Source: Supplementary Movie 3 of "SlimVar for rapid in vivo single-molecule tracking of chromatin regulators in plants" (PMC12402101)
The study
The authors build a fast, sensitive widefield microscope with a tilted, narrow laser beam (SlimVar) and use it to image fluorescently tagged VIN3 and VRN5, proteins involved in cold-induced silencing of the flowering gene FLC, in nuclei of living Arabidopsis thaliana root tips.

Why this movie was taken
It is a representative acquisition of VIN3 in a line carrying VIN3-EGFP in a vin3-4 FRI background, after two weeks of cold (about 5 °C). One smaller epidermal nucleus is filmed. The only signal is green fluorescence (488 nm excitation), shown in grey: VIN3-GFP plus autofluorescence. The strong laser bleaches the GFP during the recording, which the method uses to count molecules. Same layout as Supplementary Movie 1: left, raw data; right, the same data corrected for photobleaching and Gaussian-smoothed by 1 pixel width. Exposure 2 ms per frame; listed frame rate 25 fps, probably playback speed; the real interval between frames is not stated for this movie. Many frames in the file are repeats. Scale bar 1 µm.

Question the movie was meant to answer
How is VIN3-GFP distributed within the nucleus during cold, and does that distribution change over these very short times?

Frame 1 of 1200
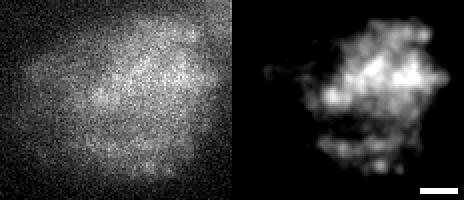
This is a living Arabidopsis root-tip epidermal nucleus in which VIN3-EGFP reports where a cold-induced silencing factor sits. From other work, VIN3 accumulates over weeks of cold and, with VRN5, works alongside the Polycomb complex PRC2 to place H3K27me3 at a small nucleation region of FLC. That starts silencing of this flowering repressor, which FRI otherwise keeps highly expressed. VIN3 self-assembles through its VEL domain, and blocking this impairs its hold on chromatin and FLC silencing; VRN5's own VEL domain is less critical (PMC7618248). The experiment asks whether VIN3 moves as dispersed molecules or as small assemblies, and uses GFP bleaching to count the molecules in each.

After two weeks of cold, VIN3 appears to be spread through much of the nucleus but unevenly. The raw signal is a broad haze that continues, more dimly, into one flank of the nucleus that the processed view leaves dark. Processing brings out a denser central band, a weaker zone beside it and several compact spots, some near the nuclear edge. The patches probably combine overlapping mobile molecules, out-of-focus VIN3 and some autofluorescence, while the compact spots are candidate assemblies. The weaker zone could be the nucleolus excluding VIN3, but raw signal there dips by less than a tenth below the region beyond it. A 2 ms exposure limits motion blur, but one frame cannot show which spots are chromatin-bound, and nothing here identifies FLC.

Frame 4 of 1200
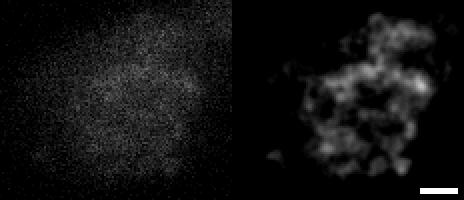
VIN3-EGFP is probably not being degraded or exported here, because raw signal falls by about two thirds in a single exposure, far faster than protein turnover could act. The loss is similar, about 65–75%, across the nucleus and in the material at the field corner, and larger still in the haze outside. Autofluorescence that bleaches quickly, GFP entering dark states, or a first exposure that simply collected more light would each fit a drop so widely shared; bleaching of VIN3-EGFP alone fits less well. The next exposure takes away only about a further sixth. Bleaching correction does not fully restore the brightness.

The pool still emitting remains spread through the nucleus, but its dense central band has broken into a patchy network that differs between successive frames. Diffusing VIN3 could produce this, but so could photon noise among fewer emitters, amplified by processing. The weak zone I tentatively called nucleolus also shifts and partly fills, so that reading is now less secure. Compact spots recur near the same nuclear edge, which is compatible with slow-moving assemblies, though their identity from frame to frame is unproven.

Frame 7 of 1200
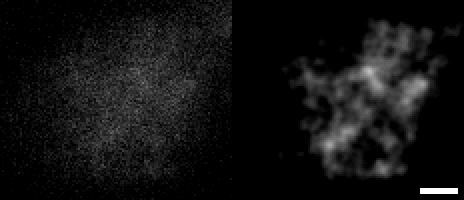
VIN3-EGFP stays spread through the nucleus while its apparent fine pattern reshuffles. The arc of denser signal across the nucleus has given way to separate patches, and the gap beneath it has largely filled, while new gaps open lower down. A nucleolus would not relocate about a micrometre over a few exposures, so my tentative nucleolus reading should be dropped. VIN3 diffusion may contribute, but photon noise in this sparse signal, sharpened by processing, could explain most of the change.

Two regions keep their signal: one at the nuclear edge and one on the opposite, lower side, the latter now drawn out into a streak. These are the better candidates for slow, perhaps chromatin-associated VIN3, although static autofluorescence or locally dense protein would also persist. The spot at the lower margin cannot be followed as a moving assembly, because a fainter neighbour already lay near its new position. Raw brightness changes little here, so the steep early loss of emitters has slowed.

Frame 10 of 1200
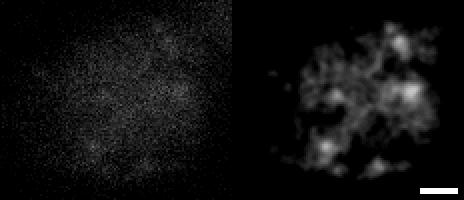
VIN3-EGFP now looks more clearly split into a dim, spread-out pool and a few compact concentrations, as expected if small assemblies, each carrying several GFPs, sit among dispersed molecules. Faint raw clusters coincide with the main spots, so processing alone did not create them, though chance crowding of photons or molecules remains possible.

Three concentrations stay within roughly 0.1 µm of their earlier positions: one near the upper nuclear edge, one on the opposite lower side and one at the lower margin. This strengthens the case for slow or confined VIN3, perhaps chromatin-bound, and makes the lower-margin spot more trackable than I suggested. Static autofluorescence is still not excluded.

By contrast, the central streak has vanished, and a spot about 1 µm away has no earlier partner close by; VIN3 could have dispersed, left focus or bleached. On the other side, the brightest spot lies about 0.3 µm inward from the side-margin concentration of the previous two exposures, so it may be the same VIN3-rich site shifting rather than something new. The change looks like one exposure step followed by repeats, so persistence across these frames says little about how long binding lasts.

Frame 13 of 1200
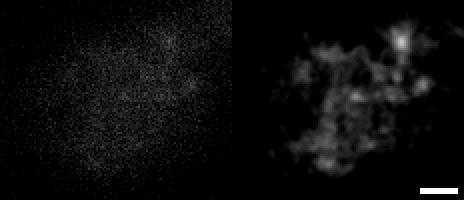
VIN3-EGFP now separates into positions that hold and others that do not, as expected if a few slow or tethered assemblies sit among more mobile protein. The concentration at the upper nuclear edge stays within about 0.1 µm through two fresh exposures, coincides with a raw cluster and stands out more strongly, making it the best candidate for confined VIN3, perhaps on chromatin. Autofluorescence that resists bleaching would also hold still, and bleaching correction can inflate its apparent gain.

The spot at the side margin dims and moves about 0.3 µm outward, which brings it back to within 0.1 µm of where it sat before its last shift. A return to the same place favours a confined VIN3-rich site over a freely moving assembly. The central spot shifts by roughly 0.4 µm and then 0.1 µm in one direction; that could be a mobile assembly, but neighbouring molecules lighting up by chance would look similar. The lower-margin spot has disappeared and the lower-side one has spread and shifted, so my case for confinement at those two sites weakens. Bleaching, movement out of focus or noise could explain the loss.

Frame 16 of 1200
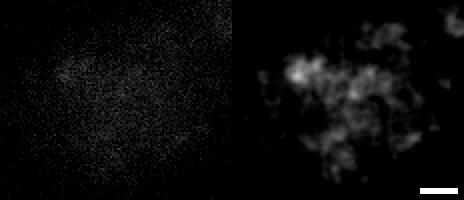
VIN3-EGFP's best candidate for a tethered assembly loses most of its signal in a single fresh exposure: the concentration at the upper nuclear edge falls to a dim patch, which is then broader and displaced by about 0.3 µm. A small assembly losing several GFPs to bleaching, drifting out of focus or releasing its molecules would all do this. My argument there for long confinement, or for bleach-resistant autofluorescence, is now weaker.

On the opposite flank, VIN3 stays moderately dense for two exposures and then concentrates into a bright pair of spots matched by a raw cluster. Bleaching cannot brighten a site, so molecules arriving, entering focus or recovering from dark states are likelier, with photon noise contributing.

The central spot seems to jump 0.7 µm, but then both positions are bright together, which favours two flickering sites over the single mover I suggested. Similar patches beyond the nucleus show how readily background mimics assemblies.

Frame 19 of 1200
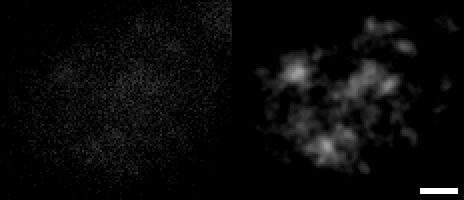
VIN3-EGFP keeps one concentration in place while much of the surrounding pattern rearranges, as expected if a slow or tethered assembly sits among mobile molecules. On the flank opposite the upper-edge site, the main spot stays within about 0.1 µm and still matches a faint raw cluster, but its companion about 0.5 µm away is gone. The companion's VIN3 may have bleached, left focus or merged into the main spot. Separate loss is simpler, since the remaining spot does not brighten.

The lower side of the nucleus regains a bright concentration supported by raw signal, so this region may repeatedly hold dense VIN3, although its peak is about 0.4 µm from the previous one. Centrally, the compact spot dissolves into a diffuse band and another appears nearly 1 µm away, too far to link confidently. The dim patch at the upper edge splits into separate spots, and one of them, with raw support, lies within about 0.15 µm of where the strong concentration sat before. VIN3 there may have left focus or gone dark briefly and come back, so that site is not yet ruled out as a slow assembly. Photon noise could still cause much of this flicker.

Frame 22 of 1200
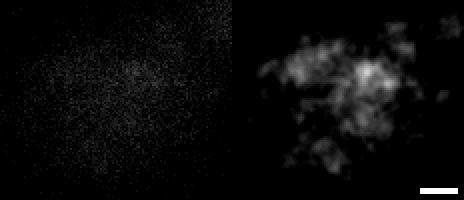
VIN3-EGFP still has no lasting dominant focus: bright emission moves from the flank and lower side toward the centre in what looks like one exposure step. The flank concentration I favoured as tethered breaks into a patch about 1 µm long, so that case weakens. The lower concentration dims, with its peak about 0.4 µm away. Bleaching, loss of focus or dispersal could explain the dimming, while photon noise could also break up the flank pattern.

The central band sharpens into a bright spot that matches a raw cluster. Bleaching cannot produce that gain, so VIN3 arriving, entering focus or recovering from dark states is possible, as is a chance crowding of photons. Its neighbour, about 0.6 µm away, stays within 0.1 µm and becomes the newest candidate for confined VIN3, though only across one step. One spot near the upper edge also holds, which argues against the whole nucleus drifting and favours local changes in emission.

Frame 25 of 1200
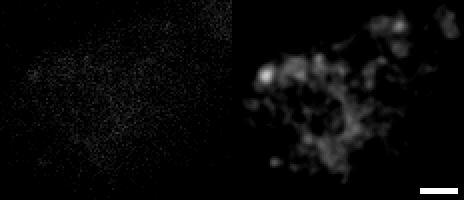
VIN3-EGFP's brightest emission again changes site, now from the centre to the far edge of the flank. Over two fresh exposures the central concentration first dims in place, within about 0.1 µm, then breaks up. That sequence fits a briefly confined assembly losing fluorophores, though leaving focus or dispersing would look similar. Its neighbour disappears one exposure earlier, so it fails as a candidate for confined VIN3. A round central spot appears for a single exposure, as a mobile assembly or chance photon cluster might.

The new flank-edge spot matches a clear raw cluster and emerges where a broader patch had just reached. VIN3 arriving, entering focus or recovering from dark states could brighten it. It lies over 2.5 µm from the lost centre, so a transfer between them is unsupported.

The broader flank stays bright mainly because it darkens more slowly. Since the second exposure its raw signal has fallen about threefold, against about ninefold on the opposite side, and the centre of the raw emission has drifted some 0.4 µm toward the flank. A laser beam that is weaker there would do this without VIN3 moving, so the flank need not be VIN3-rich. Two weaker spots near the upper edge also roughly hold position, but could be static autofluorescence.

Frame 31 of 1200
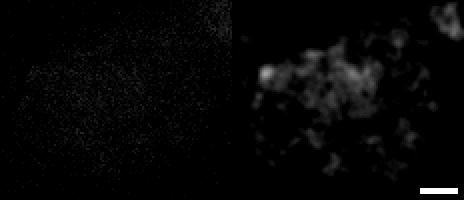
VIN3-EGFP now has its most persistent candidate for a tethered assembly: the flank-edge spot stays within about 0.1 µm through three fresh exposures while patterns elsewhere rearrange, and it stands out from photon noise. Its raw contrast holds for one exposure and then falls to well under half, as expected if a confined group of molecules loses fluorophores to bleaching. Slower bleaching on this flank helps it stay visible. Brightness alone cannot reveal individual bleaching steps here, and its position at the nuclear margin leaves a fixed autofluorescent body possible.

Centrally, VIN3 signal gathers into a bright patch matched by a raw cluster, then spreads into a dimmer, broader band by the next exposure. A brief local crowding of mobile molecules would fit, as would focus changes or photon noise. The dense region toward the lower side breaks into weak fragments, and raw emission is fainter overall, so continued bleaching probably contributes.

The upper-edge pair disappears for one exposure and only one weak patch returns nearby, so my suggestion of static autofluorescence there is weaker.

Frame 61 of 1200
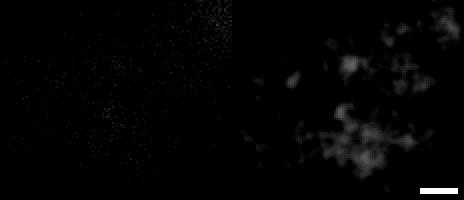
VIN3-EGFP is losing visible molecules to bleaching, so the nucleus becomes a sparse set of emitters rather than an even haze. Raw nuclear signal falls about fivefold, while signal outside, at the field corner, falls by only about a third; that material probably bleaches less or receives less light, and a general loss of detection is unlikely.

The flank-edge spot, the best candidate for a tethered assembly, stays within roughly 0.1 µm for about seven more exposures, dimming until frame 45, and is then lost; a patch lights up soon after, over 0.3 µm away. This fits confined VIN3 going dark, although release or leaving focus remain possible, and its fading weakens the fixed autofluorescent body reading. A central site also recurs within about 0.2 µm in several of the earlier exposures, so it may be a second, weaker case of confinement.

VIN3 repeatedly appears dense toward the lower side, but its peaks shift by several tenths of a micrometre, suggesting a VIN3-rich region without a stable focus. Two compact central spots now match raw clusters; one was already there an exposure earlier, the other was not. A weak zone between flank and centre comes and goes, and raw signal there reaches the nuclear average for a few exposures, so it is unlikely to be a nucleolus.

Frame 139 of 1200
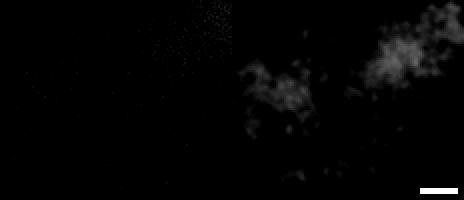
VIN3-EGFP gives one more strong case of confinement before nearly all of its visible pool goes dark. One of the two central spots recurs within about 0.2 µm in seven of the nine exposures from frame 61 to 77, each time with a raw cluster, and then is not seen again. It flickers rather than fading smoothly, being brightest at frames 65 and 75. A small tethered assembly whose few remaining GFPs blink before bleaching would do this, as would slow movement in and out of focus; its loss argues against lasting autofluorescence. The other central spot goes within about two exposures. Emission near the flank edge also returns from frame 69 to 79, roughly 0.3 µm from the earlier spot, but too weakly to tell from chance.

By frame 139 the nucleus is down to scattered photons in the raw signal, while the material at the field corner still emits, which again points to bleaching rather than failing detection. Unlabelled VIN3 cannot be seen, and the raw view cuts off the faintest emission, so the protein is probably still present but its distribution can no longer be read reliably. Later patches are broad, faint and rearranged at every sample, so photon noise magnified by bleaching correction probably dominates.

A broad glow finally brightens between the nucleus and the corner, with faint raw support. Its continuity with the corner material suggests autofluorescence or out-of-focus light more than newly gathered VIN3.

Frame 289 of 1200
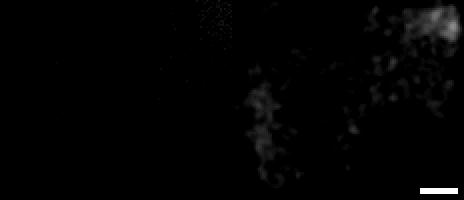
VIN3-EGFP in this nucleus is now almost entirely dark, so its distribution can no longer be read. Raw nuclear emission is down to isolated photons, and the corrected patches, some more than 2 µm long, change position and orientation at every sample. A real chromatin domain would not be rebuilt so completely each time, so photon noise amplified by bleaching correction is the likeliest source. A compact spot near the upper nuclear edge shows in one sample only. A single GFP returning from a dark state could do this, as could chance photons.

Only the corner material outside the nucleus emits in every sample, as slowly bleaching autofluorescence would. Its raw signal also shrinks gradually, so its apparent brightening after correction is not a real gain. The broad glow beside it was gone by the next sample, so my reading of it as autofluorescence continuous with the corner was too firm; noise or a passing out-of-focus source fits better. VIN3 itself has probably not left.

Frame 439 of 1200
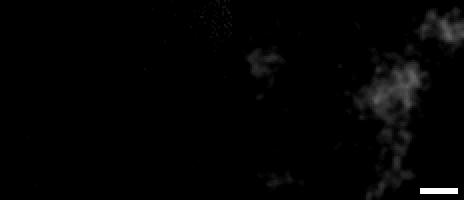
VIN3-EGFP emission shows no convincing recovery, so this nucleus is not visibly being refilled with fluorescent protein. That is expected: making and maturing new EGFP probably takes far longer than this recording, and any VIN3 reaching the nucleus from elsewhere in the lit part of the cell would probably be bleached too. The dark VIN3 may still be bound or moving, but it can no longer be followed.

The bright patch now nearly 2 µm across has no matching raw cluster and was absent one sample earlier, so it is more likely amplified noise than VIN3 gathering. The same applies to the ring of fragments just before it, which could pass for a nuclear rim or nucleolar boundary but lasts only one sample. Such patches form at many sites, which favours noise for the earlier broad glow as well.

The corner material keeps emitting in the raw signal even when correction nearly hides it, consistent with slowly bleaching autofluorescence.

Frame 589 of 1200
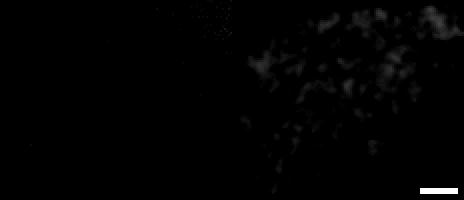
VIN3-EGFP stays effectively dark in this nucleus, so nothing new can be read about where VIN3 sits or how it moves. The broad patch at the previous time is gone by the next sample, and others 1 to 2 µm across then appear elsewhere, each without a matching raw cluster, which strengthens the case for amplified noise. One patch near the flank margin is back close to its earlier position, but it is absent for several samples in between, so it is not evidence of a tethered assembly. The lack of steadily recurring emission also gives no sign of unbleached VIN3 collecting at a fixed site, though exchange of dark molecules would be invisible.

The corner material outside the nucleus still emits in every raw sample. Slowly bleaching autofluorescence, perhaps from the cell wall, remains likely, but VIN3-EGFP in a neighbouring nucleus at the weaker edge of the beam is an alternative I had not weighed.

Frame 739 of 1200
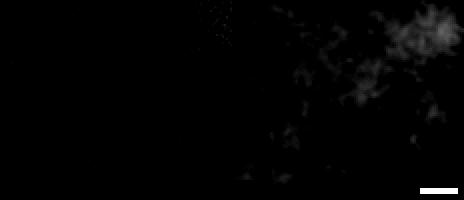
VIN3-EGFP still shows no recovery in this nucleus, so its pool remains almost entirely dark and unreadable, although unlabelled VIN3 could be bound or moving. A ring about 3 µm across appears once and could pass for a nuclear rim around a darker interior, but it is gone by the next sample and has no raw counterpart. A second such ring that fails to last makes amplified photon noise likelier than real nuclear structure.

One weak patch in the upper central region appears in three consecutive samples, shifting by roughly 0.3 and then 0.6 µm. A slow VIN3 assembly could do that, but without a matching raw cluster, chance overlap of broad noise is simpler. A patch at the lower margin recurs once, then disappears.

The corner material emits throughout. Its raw signal does not rise when the corrected version brightens and then spreads toward the nucleus, so this is not VIN3 gathering. Nothing here separates slowly bleaching autofluorescence from a neighbouring nucleus.

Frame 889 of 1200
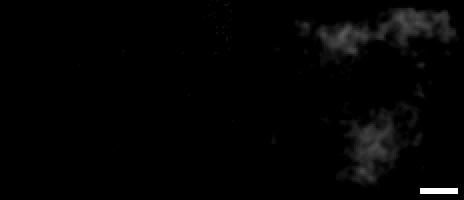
VIN3-EGFP in this nucleus remains almost entirely dark, with only stray photons in the raw signal, so there is still no sign of fluorescent protein being replenished or of VIN3 regrouping. Most corrected patches appear at one site and are gone by the next sample, as amplified photon noise would be.

One region, toward the lower side of the nucleus, might look less easy to dismiss. A patch over 1 µm wide shows there early, is absent for two samples, then returns near the end. But this place lights up in only about one exposure in five, no more often than most of the nucleus, and it lies more than 1 µm from the lower-side region that looked dense while VIN3 was still visible. Chance is therefore the simplest explanation, with no matching raw cluster to suggest surviving GFP, and a patch this broad is not a compact assembly.

The corner material still emits but its raw signal looks weaker, so the corrected band now reaching from it toward the nucleus is not evidence of VIN3 moving.

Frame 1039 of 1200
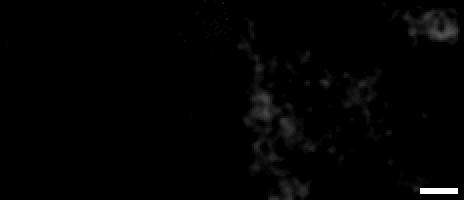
VIN3-EGFP in this nucleus stays almost entirely dark, with no steady raw emission to suggest that fluorescent protein is being replaced or is regrouping. The lower-side patch is gone by the next sample, reappears once about 0.6 µm away, then fails to hold, as chance would predict.

A patch on the flank side of the nucleus behaves differently. It recurs in four consecutive samples within roughly 0.3 µm, and over the whole interval the place lights up in about two exposures in five, roughly twice as often as most of the nucleus. It is not continuous: between appearances it is absent, and it changes from a fragmented network to a bright body over 2 µm long and then to faint remnants, without a matching raw cluster. A tethered VIN3 assembly should stay compact and dim in place. Noise riding on a weak constant signal there, from residual fluorescence or from the camera, fits better. The last patches, on the side away from the corner, fit noise too.

The corner material alone emits throughout. Its final ring could suggest a neighbouring nucleus with a dark nucleolus, but appears in only one sample, so its identity stays open.

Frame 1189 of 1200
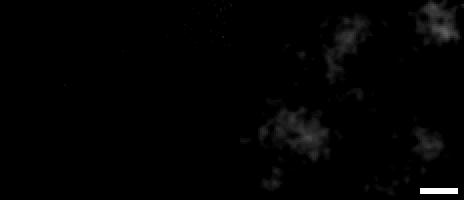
VIN3-EGFP ends the recording still almost entirely dark, with no steady raw emission returning to the nucleus, so there is no sign of unbleached protein refilling the pool. VIN3 itself has probably not left, and its behaviour in this late phase cannot be read.

On the flank half of the lower side, next to the place that recurred before and about 2 µm from the lower-side patch I dismissed as chance, weak or bright patches keep returning, including rounded bodies over 1 µm wide. This place still lights up more often than most of the nucleus, so a little residual fluorescence is possible, but a fixed camera signal would also recur. With no matching raw cluster and no constant shape, it does not behave like a tethered assembly. A bright patch beside the corner material lasts one sample, which argues against transfer toward the nucleus.

The corner material still emits throughout, but its ring does not hold, weakening the case for a neighbouring nucleolus. Evidence for VIN3's uneven distribution, and for confined assemblies, therefore rests on the early exposures.

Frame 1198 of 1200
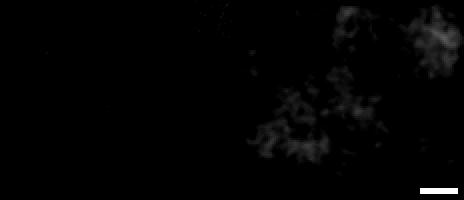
VIN3-EGFP remains almost entirely dark to the end, with no steady raw emission returning to the nucleus and so no visible renewal of its fluorescent pool. The one feature worth revisiting is the flank half of the lower side. Weak patches appear there in all five fresh samples, with centres within about 0.8 µm, while patches elsewhere in the nucleus come and go. Across the dark phase this place has lit up about twice as often as most of the nucleus, so pure noise is not enough: there is probably a weak constant contribution, from surviving GFP, autofluorescence or a fixed camera signal.

It is still not a tethered assembly. It dims, rounds up and then fragments into a network over 2 µm across, always without a matching raw cluster. It also lies almost 1 µm from the lower-side region that looked dense while VIN3 was visible, so it cannot be read as the same VIN3, and unlabelled VIN3 bound there could not be seen. The corner material emits throughout, and a brief extension from it toward the nucleus retracts, so nothing indicates transfer. Where VIN3 sits, and whether it forms confined assemblies, can be judged only from the early exposures.

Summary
In cold-treated plants, VIN3 works with VRN5 and PRC2 to begin silencing FLC. Other work shows that VIN3 builds up over weeks and self-assembles, which helps it hold chromatin (PMC7618248). Here VIN3-EGFP reports where it sits in one root-tip nucleus. Real intervals are unstated and many frames repeat, so I give frame numbers.

At frame 1, VIN3 fills much of the nucleus unevenly, with denser patches and compact spots. Emission falls by about two thirds in the first step. The drop is shared by the nucleus and its surroundings, so it reflects fast autofluorescence, dark states or a brighter first exposure as much as VIN3 bleaching. The strong laser then darkens EGFP about twice as fast on one side of the nucleus as on the flank, so emission seems to drift toward the flank without VIN3 having to move. Through frames 7–77 the fine pattern rearranges between exposures while a few concentrations hold position: the upper edge and side margin early on, the flank edge in frames 25–45 and a central spot in frames 61–77. By frame 139 nearly all visible VIN3 is dark, with no convincing recovery to frame 1198. The protein is probably still present, but later corrected patches are mostly amplified noise.

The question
The movie answers partly. VIN3 is spread through the nucleus but uneven, with raw signal supporting some of the denser areas and no clear nucleolus. Several compact spots hold one position more often than chance allows, which is compatible with a few slow assemblies among dispersed molecules but does not prove it.

The distribution does change over these short times. Up to about frame 50, about half of the fine pattern shared by neighbouring exposures is gone three exposures later, while the rest persists for at least eight. Photon noise is not shared between exposures, so this suggests a mobile pool plus a slower one. How much is VIN3 moving cannot be settled, because focus, dark states and uneven bleaching also reshuffle the pattern. From frame 139, distribution is unreadable. Nothing identifies FLC, and these frames alone do not count molecules.

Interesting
VIN3 at the flank edge stays within about 0.1 µm for eleven exposures while signal elsewhere rearranges, dims in place and is lost (frames 25–45). A central spot later recurs at one place in seven of nine exposures, flickering (frames 61–77). Both could be assemblies tethered to chromatin. In human cells, GFP-VIN3 in larger puncta exchanges over about 8–10 s (PMC7614096). I am fairly confident that both hold position; that they are tethered VIN3 is of low to moderate confidence, since autofluorescence remains possible. Tagging the FLC locus and the nuclear envelope, counting bleaching steps and filming untagged plants would test this.

The flank outlasts the opposite side (frames 3–45). I am confident of this; uneven illumination is the likeliest cause, but slower-bleaching autofluorescence on that side could contribute. Mapping the beam, or filming free nuclear GFP in the same way, would tell them apart.

VIN3 repeatedly looks dense toward the lower side without a stable focus (frames 19–61). Molecules might exchange within a favoured chromatin region. Confidence is low, and the faint signal that recurs late in the dark phase lies almost 1 µm away and may be a camera signal. A chromatin marker and repeated low-dose imaging with timed intervals could separate exchange from noise.

Material at the field corner keeps emitting long after the nucleus darkens (frames 61–1198). I am confident that it lasts longer, but not what it is: slowly bleaching autofluorescence, perhaps cell wall, or a neighbouring nucleus receiving less light. Wall and DNA stains, untagged plants and a shifted beam would distinguish these.

